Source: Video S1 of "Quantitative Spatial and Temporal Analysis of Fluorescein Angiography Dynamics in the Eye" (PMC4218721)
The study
The authors film sodium fluorescein, a fluorescent dye, in the back of the eye of anaesthetised adult Long Evans rats, and develop a way to measure its brightness over time at every pixel. They use control eyes and, in a separate group, eyes with laser injury.

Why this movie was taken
It is the basic example recording of the method, apparently from an uninjured control eye. A bolus of 1% fluorescein was pumped into a femoral vein over 4 s. A rodent fundus camera viewed the posterior retina, centred on the optic nerve, with blue excitation and a green barrier filter, so green signal reports the dye. Vessels of the choroid, the layer under the retina, can also contribute. Single panel; the full field is about 3 mm across. Images were acquired at 30 per second for 30 s from the start of infusion, but this file has only 206 frames, so the real time per frame is uncertain. No clock or scale bar is visible in the frames seen.

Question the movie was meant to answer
How does dye fluorescence change over time across the retina after injection, and does it differ between types of vessel?

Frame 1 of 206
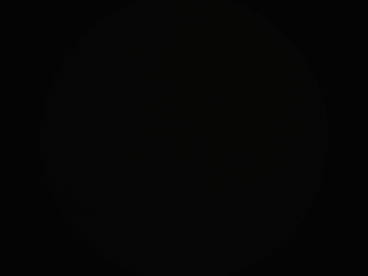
The posterior rat eye has two blood supplies, and the fluorescein bolus is about to trace both. The central retinal artery enters at the optic nerve head and sends branches outward over the inner retina; capillaries then drain into veins that converge back on the disc. Beneath, ciliary arteries feed the choroid, which nourishes the photoreceptors. Retinal endothelium is sealed by tight junctions and should hold the dye in the vessels, whereas the choriocapillaris is fenestrated and leaks it, with the retinal pigment epithelium blocking its passage into the retina. In pigmented Long Evans rats, melanin should partly mask the choroidal signal.

Dye from the femoral vein must cross the right heart, lungs and left heart before reaching the eye, so the order and speed of filling report circulation through arteries, capillaries and veins.

At this moment the eye holds almost no detectable dye: the recorded frame is essentially black. Strong brightening reveals a faint, thin line running outward from a small spot near the centre, probably the first dye in a retinal artery at the disc. A diffuse glow in one sector may be early choroidal filling, but autofluorescence or uneven illumination could also produce it. No venous filling is recognisable.

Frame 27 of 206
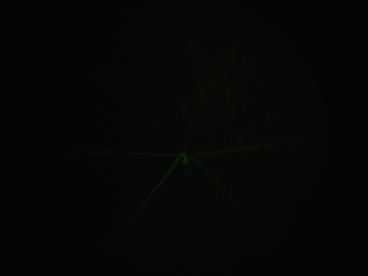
The leading edge of the fluorescein bolus is now filling the retinal arteries and the choroid together. Dye already faint in one arterial branch spreads outward along it, and at least three more branches light up from the disc. The first branch stays ahead at first, probably because of small differences in path length or flow. All then brighten as blood carrying more dye arrives, faster in the later part of this interval, although the recorded signal remains very low.

The glow in one sector has strengthened and gained a sharp edge and bright patches, so it is now better explained as choroidal filling than as autofluorescence. The edge probably marks a boundary between territories fed by different ciliary arteries, though uneven pigment masking could contribute. A thin dark line running from the disc across this glow is probably a vein still carrying dye-free blood, silhouetted against the deeper choroid. Neither venous filling nor a clear retinal capillary blush is visible, as expected early in the arterial phase.

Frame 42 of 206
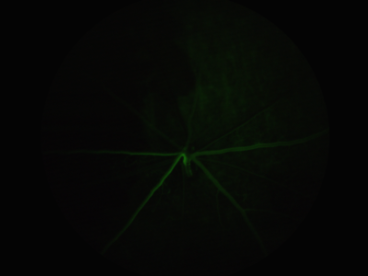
The fluorescein bolus is now moving from the main retinal arteries into their finer branches, and the first dye is probably already returning in veins. The arteries keep brightening as more concentrated dye arrives, most steeply late in the interval. Slower trunks have joined in: one artery becomes distinct across the choroidal glow and another fills on the opposite side of the dark sector. Short side arterioles leave the main trunks, and a fine, twisting mesh emerges beside one artery, probably the first retinal capillaries receiving dye.

Thin radial lines also appear between the arterial trunks. One runs along the edge of the dark line that probably marks an unfilled vein; another begins where a small side vessel joins it and brightens from there toward the disc. Both fit early venous return, in which dyed blood from the nearest capillaries hugs one wall while the rest of the lumen stays dye-free. A neighbouring arteriole remains possible for either line, and most of the venous blood is still undyed.

The choroid brightens and becomes mottled, perhaps as its lobules fill, and the glow now extends to the opposite side of the disc. Its borders stay largely fixed while one sector remains dark, favouring separate ciliary territories or pigment masking over dye spreading sideways.

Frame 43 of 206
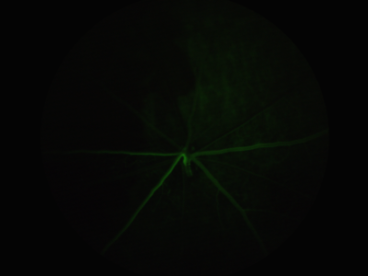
The fluorescein bolus is still in its filling phase, and the circulation did not visibly advance over this single-frame step. The arterial trunks gain only about 3-6%, in line with their steady climb, no further branch has filled, and the choroidal glow keeps its mottling and its edge against the dark sector. The dye wave therefore changes little over one frame, as expected when the bolus, infused over 4 s, has been spread further by its passage through the heart and lungs.

The arteries remain unequal. The narrow loop at the disc and the first-filled trunk leaving it are brightest close to the disc, but farther out a broad trunk on the opposite side carries more signal than either narrow trunk from the loop. Arterial brightness therefore follows vessel width and depth, and perhaps illumination, as well as dye arrival. The lag of the two trunks bordering the dark sector, which are still faint, is better evidence of later delivery. The thin streams beside the presumed veins are unchanged.

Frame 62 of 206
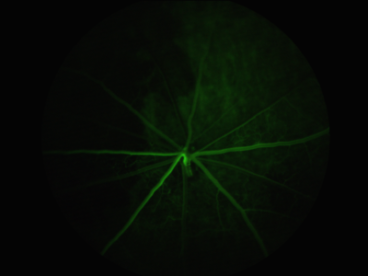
Venous return is strengthening in the retina: dye that has crossed the capillaries is coming back toward the disc in more vessels. The six wide arterial trunks keep brightening, and between them run fainter radial vessels, alternating with them as retinal veins do in rats. Several of these carry dye as thin lines. In the vein opposite the dark sector the stream lies along the wall where small tributaries join and begins to spread across the lumen; another vein shows a bright line beside a dark strip. This fits laminar flow, where dyed blood from the nearest capillaries hugs the wall while undyed blood fills the rest of the vein, though flow direction cannot be seen directly. The vein between the two slowest arteries is still mostly dark, with only a faint line along it.

The twisting capillary mesh is clearer on both sides of the disc, supporting this passage. The slower trunks fill further outward, while the choroid brightens behind largely fixed borders. Brightening is steep throughout the lit area, so changing illumination or gain could contribute, but the unequal timing of the vessels cannot come from that.

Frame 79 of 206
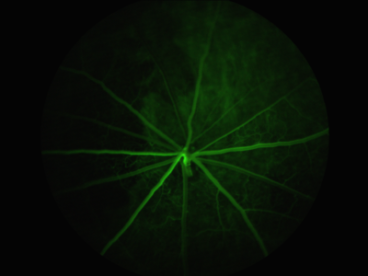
Venous return is now better supported: fluorescein that has crossed the retinal capillaries is gathering in the radial vessels between the arterial trunks. These vessels become clearer through the interval, including two on the side where the retina had been darkest. Some still fill unevenly across their width. In the vein opposite the dark sector, one bright stream stays on the wall where tributaries enter and grades into a dimmer opposite side; in its neighbour, two streams with a darker core between them merge as the vein fills. The pattern thus depends on which sides the dyed tributaries join, as laminar flow would produce.

Upstream, the arteries have not yet begun to clear. The earliest trunks gain about 40%, and the slowest, which crosses the dark sector, gains 70-90% and can now be followed toward the field margin. The capillary mesh is denser around the disc, and small tributaries join the probable veins.

The brighter choroid gains about 40% too, behind the same borders. Vessels gain signal unequally, so a change in illumination or gain alone cannot explain the filling, although it could add to it. I see no spreading haze around retinal vessels that would suggest leakage.

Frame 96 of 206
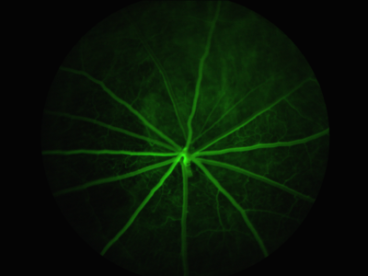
Dye is now accumulating in the veins proportionally faster than in the arteries that feed them, moving the retina from early laminar toward fuller venous filling. Most veins gain by half or double their signal and broaden as dye spreads across more of each lumen. The vein opposite the dark sector fills across nearly all its width, while the two veins on the formerly dark side become continuous farther from the disc. Tributaries probably enter with progressively dyed blood from longer capillary routes.

Filling remains staggered: the vein between the two slowest arteries now shows two bright edges around a darker centre, an earlier laminar stage. The arteries are still gaining too, but unequally. The earliest trunks rise by only about a fifth and are flattening, whereas the slowest rises by more than half, adding as much signal as the veins beside it. Late arterial delivery could therefore explain why its neighbouring veins lag.

The bright choroid levels off, and its edge softens as the dark sector brightens by about half. Late choroidal filling or overlying retinal capillaries could explain this; a purely fixed pigment mask would not by itself make one side rise later. No focal leakage is evident.

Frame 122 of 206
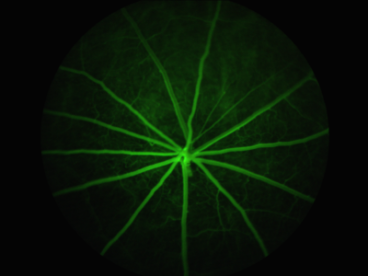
The retina is approaching full venous filling just as its dye supply begins to fall in part of the arterial tree. The vein between the two slowest arteries changes most in form: its two bright wall streams widen, its dark core fills in, and it becomes a broad vessel traceable to the field margin. The vein with the dark strip alongside also fills across most of its width, confirming that the strip was undyed blood in the same lumen. Residual streaking shows that mixing is still incomplete.

The arteries are not in step. The earliest trunks peak and dim slightly, especially the first to fill, while the two bordering the formerly dark sector still gain, the slower of them by about a third. The bolus peak is thus reaching different arterial branches at different times. The bright choroidal glow weakens while the formerly dark sector gains a little, evening out the background. Because some vessels brighten as others fade, a gain change cannot explain both. Artery and vein signals are now nearly equal on average.

Two thin vessels crossing the bright choroidal sector have not broadened, so they are probably small vessels rather than partly filled veins. No leakage is evident.

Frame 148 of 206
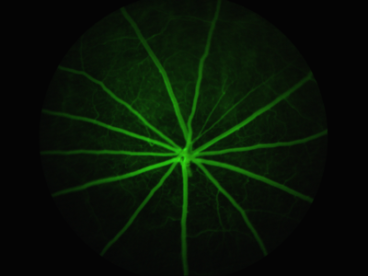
The artery-vein relationship has now reversed in most of the retina: the arteries are carrying the falling tail of the fluorescein bolus while the veins still collect dye delivered earlier. Five of the six arterial trunks lose about 7-20%, and most now look dimmer than the veins beside them. The slowest trunk, which crosses the formerly dark sector, is only now at its peak. The two veins flanking it gain about a quarter, whereas the other veins gain only a few percent, so late arterial delivery and late venous filling go together. A lower gain cannot explain arteries and veins moving in opposite directions. The arteries keep essentially the same width, so nothing suggests that they constrict.

The vein between the two slowest arteries, and the one that had the dark strip, lose nearly all their streaking. Their tributaries are probably now delivering blood of similar dye content, including from the longest capillary routes, so the streams no longer differ.

The choroidal glow weakens further, leaving fine retinal vessels near the disc easier to pick out. No haze spreads from vessel walls, consistent with an intact inner blood-retinal barrier.

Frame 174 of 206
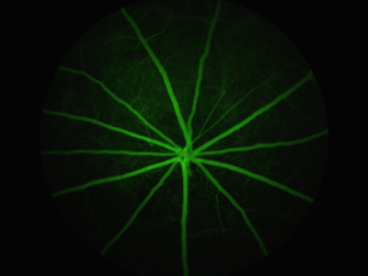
The retina is now in the late venous phase: blood with progressively less dye enters the arteries, and most veins have stopped gaining dye. All six arterial trunks, now including the slowest, fade by about 12-19%, and most are clearly dimmer than the broader veins alternating with them. The veins change less and not together: most dim by about 4-13%, but the last-filled vein, between the two slowest arteries, still gains about 6% and reaches its peak near the end of the interval. Its territory is therefore still delivering the top of the bolus after the others have passed it. A field-wide drop in illumination could account for part of the slight losses, but not for one vein rising as the arteries fall.

The fine capillary mesh and choroidal glow also weaken, as expected when both beds receive more dilute blood. Underneath, the bolus is probably mixing into the whole blood volume and escaping through leaky capillaries elsewhere in the body; kidney clearance is likely too slow to dominate. No second arterial brightening marks recirculation, and no haze gathers around retinal vessels.

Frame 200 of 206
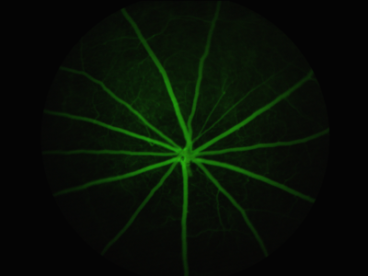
The retinal circulation is now in a slow washout that includes every vein, as the blood draining from the capillaries starts to carry the falling tail of the bolus. The last-filled vein has passed its peak and dims by about 5%; the other veins lose about 8-16%, now much like the arteries. The capillary mesh and choroid also fade, gradually and with no abrupt step. Because this small loss is nearly field-wide, a slight fall in illumination could contribute, but most veins remain brighter than the neighbouring arteries, so the reversed order persists.

Arteries and veins should approach the same dye content once it is evenly mixed in the blood, and their signals have not yet converged. The missing second arterial peak does not rule out recirculation: rat blood circulates within seconds, so returning dye probably merges into the tail of a 4 s infusion and helps keep the arteries visible.

Vessel edges stay distinct and no haze builds around them, so the retinal barrier appears to hold over this short recording.

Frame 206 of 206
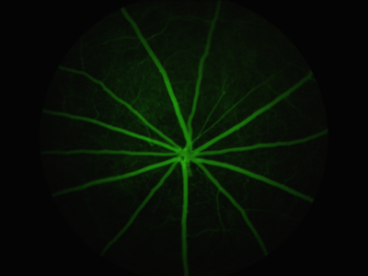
The retinal circulation did not visibly change over these last six frames: any further dimming of arteries, veins or choroid is no larger than the flicker between neighbouring frames. Fluorescein is therefore in a slow late decline, far slower than its rise, as expected once the bolus tail is diluted by mixing and recirculation.

The recording ends with the veins still brighter than the alternating arteries, so the blood leaving the retina probably still carries slightly more dye than the blood entering it. The wider venous lumens could also contribute, because a thicker column of blood holds more dye. Vessel types thus differed mainly in timing: arteries rose and faded first, while capillary transit delayed and spread the venous response. Vessel edges remain sharp without surrounding haze, but so short a recording cannot exclude slow leakage.

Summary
Fluorescein traces two blood supplies: sealed retinal vessels that run from the disc through capillaries and back in veins, and the patchy choroid beneath. No clock is visible, so times are frame numbers. By frame 1 faint dye probably already marks one artery. Through frames 27-43 six arterial trunks and the choroid fill, unevenly between branches, and by about frame 42 thin wall streams probably mark the first venous return. Through frames 62-122 these streams widen and replace dark cores of undyed blood, as laminar venous filling would produce. The bright choroid peaks near frames 91-97, the earliest arteries near 99-107 and the slowest near 130. Five veins peak at about 134-159 and the last near 172. By frame 148 most veins outshine their neighbouring arteries, and by 200 everything fades slowly. Frame 206 adds no visible change. Vessel edges stay distinct without spreading haze, consistent with an intact retinal barrier, though this recording is too short to exclude slow leakage.

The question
Yes, fluorescence dynamics differ between vessel types. Arteries reach half their maximum at about frames 58-84 and veins at 80-103, a mean lag of 22 frames, or about 30 if surrounding glow is subtracted. If the frames kept the 30 per second acquisition rate, that is 0.7-1.0 s. In rats of this strain under a similar protocol, median half-rise was 6.4-6.7 s in retinal arteries and 7.3-7.6 s in veins [PMC5643486], so the rate is plausible but unproven. Capillary transit probably causes this delay and spread. The choroid's brighter part rises with the earliest arteries and fades first. The movie answers clearly for the order of filling and the artery-vein reversal, but only partly for quantities: frame timing is uncertain, no dye-free baseline is certain, illumination may drift, vessel width affects brightness, and retinal capillary signal overlaps that of the choroid.

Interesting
1. Arteries of one retina fill at different times. Three trunks reach half-maximum at about frames 58-62, the others at about 67-84, latest in the trunk crossing the dark choroidal sector. Brightness alone misleads: a broad trunk outshines both narrow ones away from the disc. The stagger is clear, its cause uncertain; repeat injections and Doppler OCT flow measurements could test branch differences in flow.

2. The two veins flanking the slowest artery fill last, at half-maximum near frames 100-103. They lag the average of their bordering arteries by about 22-26 frames, within the 16-26 seen for all veins. Late arterial supply therefore probably explains most of their delay, without slower capillary transit. Which arteries feed each vein is inferred from position; tracking labelled red cells would test it.

3. The choroidal glow has a sharp border at frame 43 that softens by 96. Background signal beyond it reaches half-maximum near frame 88 instead of 60 and peaks about 30 frames later. Fixed pigment masking alone would dim that sector but not delay it. Either a ciliary territory fills late, or masking leaves mainly late retinal capillaries visible. I am unsure; indocyanine green angiography, including in albino rats, could distinguish them.

